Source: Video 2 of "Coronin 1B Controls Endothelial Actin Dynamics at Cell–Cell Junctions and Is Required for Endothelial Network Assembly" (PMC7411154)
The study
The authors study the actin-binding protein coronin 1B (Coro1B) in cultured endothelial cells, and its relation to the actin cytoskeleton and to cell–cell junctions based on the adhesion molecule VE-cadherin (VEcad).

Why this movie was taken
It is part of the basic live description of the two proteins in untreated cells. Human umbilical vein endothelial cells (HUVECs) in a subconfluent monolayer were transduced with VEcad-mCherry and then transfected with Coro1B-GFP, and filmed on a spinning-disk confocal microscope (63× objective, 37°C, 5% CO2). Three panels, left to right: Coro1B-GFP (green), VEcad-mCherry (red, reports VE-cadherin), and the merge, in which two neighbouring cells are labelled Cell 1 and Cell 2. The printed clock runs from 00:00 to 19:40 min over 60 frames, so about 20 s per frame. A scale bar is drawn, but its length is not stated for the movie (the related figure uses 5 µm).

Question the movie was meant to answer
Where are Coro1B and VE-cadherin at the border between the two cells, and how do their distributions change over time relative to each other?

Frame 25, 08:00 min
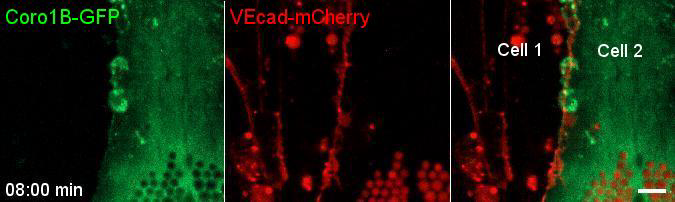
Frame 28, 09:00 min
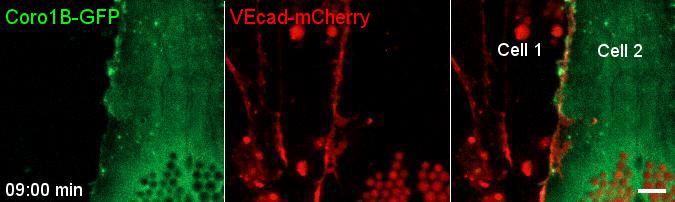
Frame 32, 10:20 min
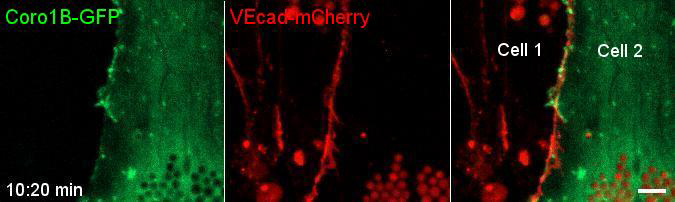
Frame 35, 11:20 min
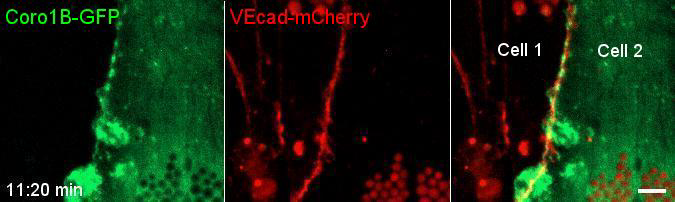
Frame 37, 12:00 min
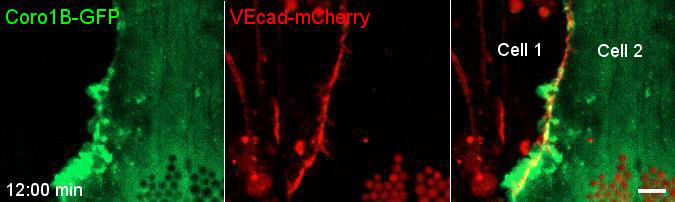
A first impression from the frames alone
Coro1B rings and lobes cross the VE-cadherin line to both sides without breaking or displacing it locally. Seen: at 07:40-08:20 Coro1B forms rings that expand on both the Cell 1 and Cell 2 sides of a thin, continuous VE-cadherin line. The 11:20-12:20 lobe also straddles an intact line, and the lobe at 18:20 hollows out by 19:00. Only Cell 2 visibly carries Coro1B-GFP, so its signal on both sides is not what a simple edge lamellipodium should give. Inference: this may be a self-propagating actin wave or circular ruffle on Cell 2's basal or apical membrane, passing the adhesion plane without using it as a boundary. Established: coronins help disassemble branched actin, which could hollow the centre.

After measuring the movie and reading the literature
Actin-protein patches spread across a cell–cell seam
In one film of two blood-vessel lining cells, two of four named patches of the actin regulator coronin 1B lay on both sides of a continuous line of the adhesion protein VE-cadherin, which probably reflects flaps of one cell overlapping its neighbour together with actin patches in the same cell, both already known behaviours.

The deciding tests for cause (z-stack, membrane or actin marker, perturbation) cannot be run on this movie, and the one timing test available did not support the idea that Cell 2's rings lead. What follows is therefore mainly about where the protein is.

Cell 2 is the only cell with detectable coronin 1B-GFP; Cell 1 is at background. Of four structures the first reader named, two straddle the VE-cadherin line. Rings midway down (frames 24-26) of 1.4-1.8 um radius have dim centres within about 1 um of the line, although frame 25 is almost all on the Cell 2 side. The large lower lobe covers 407 px on the Cell 1 side and 602 px on the Cell 2 side at frame 37, and is gone by frame 41. The other two do not straddle: the frame 33-35 patch lies in Cell 2, and the frame 56-58 lobe is past the end of the VE-cadherin line. Across eight Cell 1-side episodes, three overlapped Cell 2-side signal by 0.4 or more and two not at all. The two sides coincide overall (r=0.46, shuffled 95th percentile 0.075), but this falls to 0.17 without the two big events.

VE-cadherin stays continuous in these events. "Without displacing it" holds midway, but the junction advanced 6.3 um during the large lobe, faster than before or after. One event cannot show cause.

VE-cadherin beside the line is raised under Cell 1-side lobes (50.5 vs 29.6 grey levels), as expected for overlapping junction-associated lamellipodia, the source paper's account. It is also somewhat raised under Cell 2-side patches (36.4 vs 26.8), so the sign is not specific. Signal beyond the line is therefore ordinary for a lamellipodium that overlaps a neighbour. Patches inside Cell 2 suggest actin rings on its own cortex. That these feed the lamellipodia is unproven: the Cell 2 side, if anything, lags (r 0.41 one frame later, 0.38 one frame earlier), and ring radius did not grow.

The nearest paper opened, PMC4320108, reports expanding actin rings in HUVEC that give rise to lamellipodia near the edge, and lamellipodia passing beyond the VE-cadherin belt. Left as new is coronin 1B and VE-cadherin imaged together in such a two-sided patch. Figure 2B already shows a Cell 2-side patch without comment.

I infer, at about 50%, cortical patches plus overlapping lamellipodia in Cell 2. A wave crossing the adhesion plane is possible but untested. The other movie has no VE-cadherin marker, so nothing is claimed beyond this one border.

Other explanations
1. Plain JAIL from Cell 2 plus unrelated Coro1B patches in Cell 2 (25%). For: source paper's account; 2 of 8 Cell 1-side and 3 of 8 Cell 2-side episodes have no partner; L-R correlation 0.17 without the two big events. Against: same rows and frames in the two largest events; rings round the line at f24-26.
2. Cell 2-side Coro1B answers overlap by unlabelled Cell 1 protrusions (12%). For: VEcad spur on the Cell 2 side before the ring; VEcad 36.4 vs 26.8 under Cell 2-side patches; Cell 2 side lags slightly. Against: rows 96-110 under the ring have little Cell 2-side VEcad (13-21).
3. Tilted or folded edge, or focus change (8%). For: no z-stack. Against: VEcad line thin and bright, droplets stay in focus. Not excluded.
4. Low Coro1B-GFP expression in Cell 1 (4%). Against: Cell 1 at background.
5. Bleed-through or misregistration making the two-sided green (<1%): measured, excluded.

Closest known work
Nearest, opened: PMC4320108, HUVEC with GFP-actin or VEcad-GFP: concentrically expanding actin rings (actin clouds) that give rise to lamellipodia near the cell edge, and lamellipodia protruding beyond the VEcad belt and overlapping neighbours. Left as new: coronin 1B and VEcad seen together in a patch on both sides of a continuous line (2 of 4 named events, one movie).
PMC7411154 (source, opened): Coro1B on JAIL; Cell 2-side half not described in passages read.
PMC7815704, PMC5738342 (opened): JAIL overlap neighbours and form plaques, starting at reduced VEcad.
PMC6119192 (opened): zebrafish junction-based lamellipodia without dissolution of the junction, mosaic labelling; no coronin.
PMC8437435 (opened): mosaic HUVEC, asymmetric apical junctional protrusions.
PMC2851664 (opened): circular actin waves with coronin at cytoplasmic face and back, Dictyostelium. PMC3206032 (opened): ventral actin waves, U2OS. PMC10173786 (opened): lamellipodia-like protrusions, MDCK junctions.
Martinelli et al. 2013 (ventral lamellipodia) not available, so not compared.

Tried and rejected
First VEcad tracing jumped to red vesicles; replaced by seeded tracing. Cell 2-side map on the green panel was contaminated by the printed clock; merge-panel green used instead. Cell 2-side reach values in a check are limited by the window and unrelated bright cytosol; only areas used. A check gave no output, repeated as a check. The f42 ring fit landed on Cell 2 cytosol and the f23 fit (r 7 px, 86/40) is not a clear ring; neither is used. Junction push by lobes row by row: no correlation (0.03, p=0.25). Cell 2 side leading Cell 1 side: not supported by lag test. No ring speed: each ring lasts about 4 frames.

